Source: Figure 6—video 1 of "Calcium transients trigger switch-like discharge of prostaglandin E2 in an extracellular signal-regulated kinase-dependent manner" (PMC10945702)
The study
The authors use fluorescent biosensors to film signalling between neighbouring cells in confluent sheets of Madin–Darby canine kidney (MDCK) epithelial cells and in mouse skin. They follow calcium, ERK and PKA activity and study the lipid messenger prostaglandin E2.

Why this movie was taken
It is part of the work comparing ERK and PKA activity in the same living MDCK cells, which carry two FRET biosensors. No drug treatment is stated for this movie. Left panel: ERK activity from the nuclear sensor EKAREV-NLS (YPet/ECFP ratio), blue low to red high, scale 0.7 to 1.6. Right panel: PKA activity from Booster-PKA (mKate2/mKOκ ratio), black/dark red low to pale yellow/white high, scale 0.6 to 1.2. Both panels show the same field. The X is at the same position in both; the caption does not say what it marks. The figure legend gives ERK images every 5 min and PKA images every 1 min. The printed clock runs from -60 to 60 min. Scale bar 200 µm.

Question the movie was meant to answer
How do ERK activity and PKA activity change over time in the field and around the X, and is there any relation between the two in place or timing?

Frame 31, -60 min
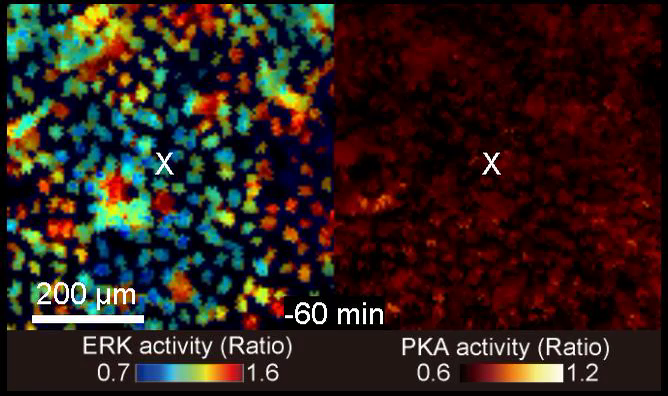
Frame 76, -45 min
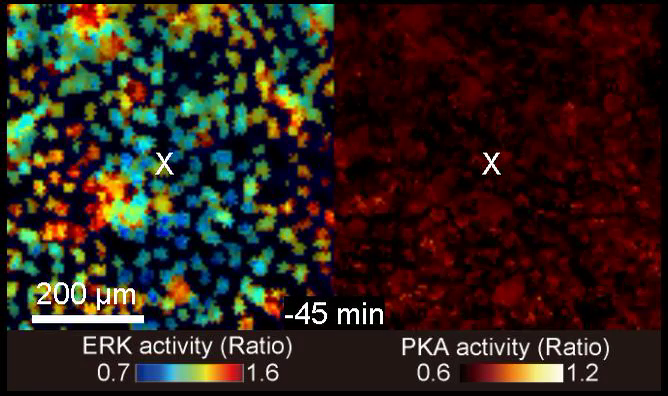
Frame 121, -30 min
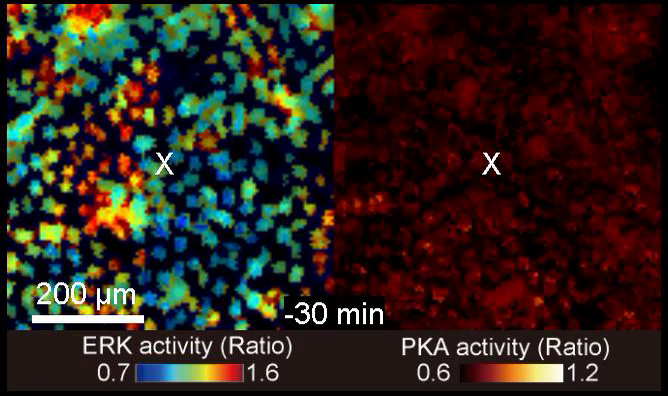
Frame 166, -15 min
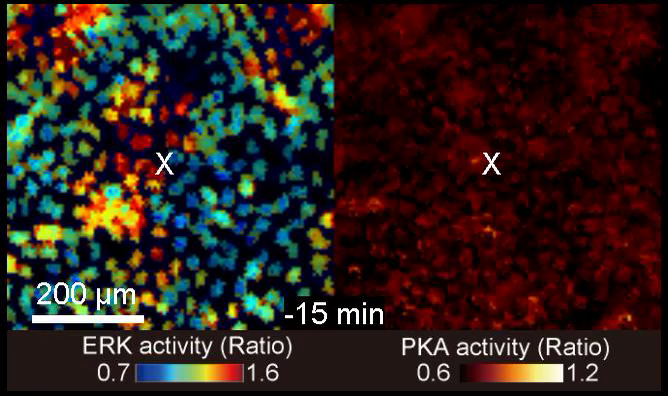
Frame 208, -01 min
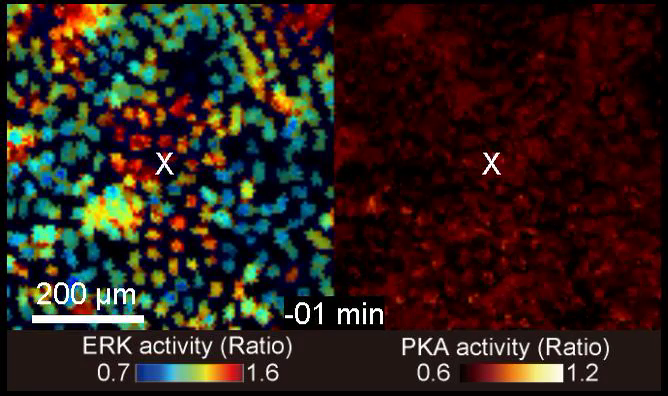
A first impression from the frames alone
The ERK wave may travel with a wave of cell spreading: active nuclei look smaller and farther apart. Seen: wherever the active band sits, nuclei often appear as small, discrete spots with wide dark gaps, as at far right at -60 min, in the group below the X at -12 to -1 min, and on the right at 43-60 min. Quieter areas show larger nuclei that often touch. The sparse look appears in different places as the band moves. Known: in MDCK sheets, stretch and ERK activation are mechanically coupled. Inference: the chemical wave carries a packing or height wave, which would also explain the faint PKA ratio rise over ERK-active areas and could supply a mechanical trigger for messenger release near the X. Caution: an intensity-weighted display or defocus could shrink dim nuclei.

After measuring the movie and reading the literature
Nuclei move slightly apart during an ERK wave
In one filmed field of kidney cells, 40 of 49 tracked nuclei stood farther from their neighbours (about 5%) when their ERK signal was high, which fits a stretch-and-signal coupling already described for such waves; the smaller look of the active nuclei may be largely a display or haze effect.

The first reader saw small, widely spaced nuclei wherever the ERK-active band sat and proposed a wave of cell spreading. What went against it comes first. Within single frames, active nuclei are neither farther apart nor clearly smaller than quiet ones. In the mid-ratio range, where colour decoding is safest, the spacing relation misses significance (r=0.16, p=0.06). No second field could be tested: the three other movies opened showed no ERK sensor.

Followed over time, the spacing half holds in this field. Distance to the same neighbours was higher at high ERK in 40 of 49 nuclei, by about 5%. The correlation is 0.42 and is positive in 9 of 11 blocks. It beats every block-wise and whole-field time shift tried and survives removal of linear drift. Spacing leads ERK by 5 min (bootstrap 5 to 10), which is one or two images. Nuclei move apart in the half hour before high ERK and draw together after it. Of the three zones named, two show a clear rise; the far right at -60 min shows little, though the next band there does.

The small-nucleus half is weaker. Spots were smaller at high ERK in 62 of 80 nuclei, but only the dim skirt shrinks: area at 85% of peak brightness stays at 45 pixels. Fixed-size simulated nuclei lose 0-6% under a flat colour scale, and 20-30% under the printed one. Reduced overlap and haze as neighbours separate, with display, can explain most of it. True nuclear shrinkage is untested and needs raw images. Stretched MDCK nuclei on average extend, the opposite sign.

The best explanation is the published coupling in which extension activates ERK and contraction follows, as summarised in PMC7935486. ERK-linked cell enlargement in MDCK is also stated in PMC7892579. Cause and direction here are inferred, since nothing was perturbed and no cell borders or heights were imaged. The source paper analyses ratios only, in text, Methods, Figure 6 and both its supplements. What remains new is the setting: a confluent sheet with no stated wound.

The suggested mechanical trigger for messenger release is not supported. Around the X, spacing rises smoothly and is highest after the one PKA burst. A single burst cannot settle this either way.

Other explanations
1) Display or haze as main cause of the small spots (0.6). For: only the skirt changes; the dark-red end is dim (90th percentile brightness 0.62 above 1.5, against 0.84-0.93 at 1.0-1.5); a simulated nucleus of fixed size loses 0-6% with a flat scale and up to about 20-30% with the printed colour bar and YPet intensity. Against: mid-scale colours reach full brightness, which favours the flat scale, and the area trend persists at 1.0-1.45 (r=-0.26). Does not explain centroid spacing.
2) Slow drift or tissue flow that coincides with ERK in one period (0.2 for spacing). Against: survives linear detrending, block shifts and whole-field shifts. For: one period only, and 2 of 11 blocks do not show it.
3) Fixed sparse regions (0.05). Against: the signal is within-nucleus over time and static comparisons are null.
4) Donor dimming as FRET rises (0.1). Against: displayed peaks brighten by 15% at high ERK. For: ERK-high zones look darker in Figure 6A, where the dark-red colour end could also do it.
5) True nuclear compaction while cells spread (0.25). For: 62 of 80 smaller spots. Against: unchanged core.

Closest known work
Nearest: PMC7935486 (passages opened). Cochlear duct ERK waves with strain-rate cross-correlation; it states, from Hino 2020 and Boocock 2021, that cell extension activates ERK and ERK then drives contraction, and that such waves occur in migrating MDCK sheets. Same: sign and order of strain and ERK. Differs: cochlea here measured directly, migrating MDCK cited; this movie is a confluent sheet with no stated wound, with a PKA burst.
PMC7892579 (passages opened). MDCK wound sheets with a nuclear ERK sensor; states cell size or volume and mobility rise with ERK. Same cell type; wound-driven and modelled.
PMC12308074 (passages opened). Stretched MDCK: nuclear strain on average positive, about half the cell strain. Opposite in sign to smaller spots.
Hino 2020 and Boocock 2021 were not opened and are known only through these. A report on unwounded confluent MDCK may exist; eight searches plus one did not find it.
Left as new: only the setting (no stated wound, alongside one PKA burst).

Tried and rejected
First segmentation on projected intensity gave a positive area-ratio relation (rho 0.35), because blue intensity was mis-scaled and background entered the nuclear ratio; replaced by peak-relative brightness and core hue. Static comparisons gave nothing. Territory from per-frame triangulation gave r=0.01, affected by changing detections; replaced by distances to the same neighbours. Track-wise shift nulls were too narrow because neighbours are not independent; replaced by block shifts, whole-field shifts and block bootstrap. Fixed-threshold area gave only r=-0.08, as spots also brighten. PKA baseline against ERK: r=0.56 within place, above all common shifts (highest 0.44); bleed-through and geometry were not separated, so it was not used.

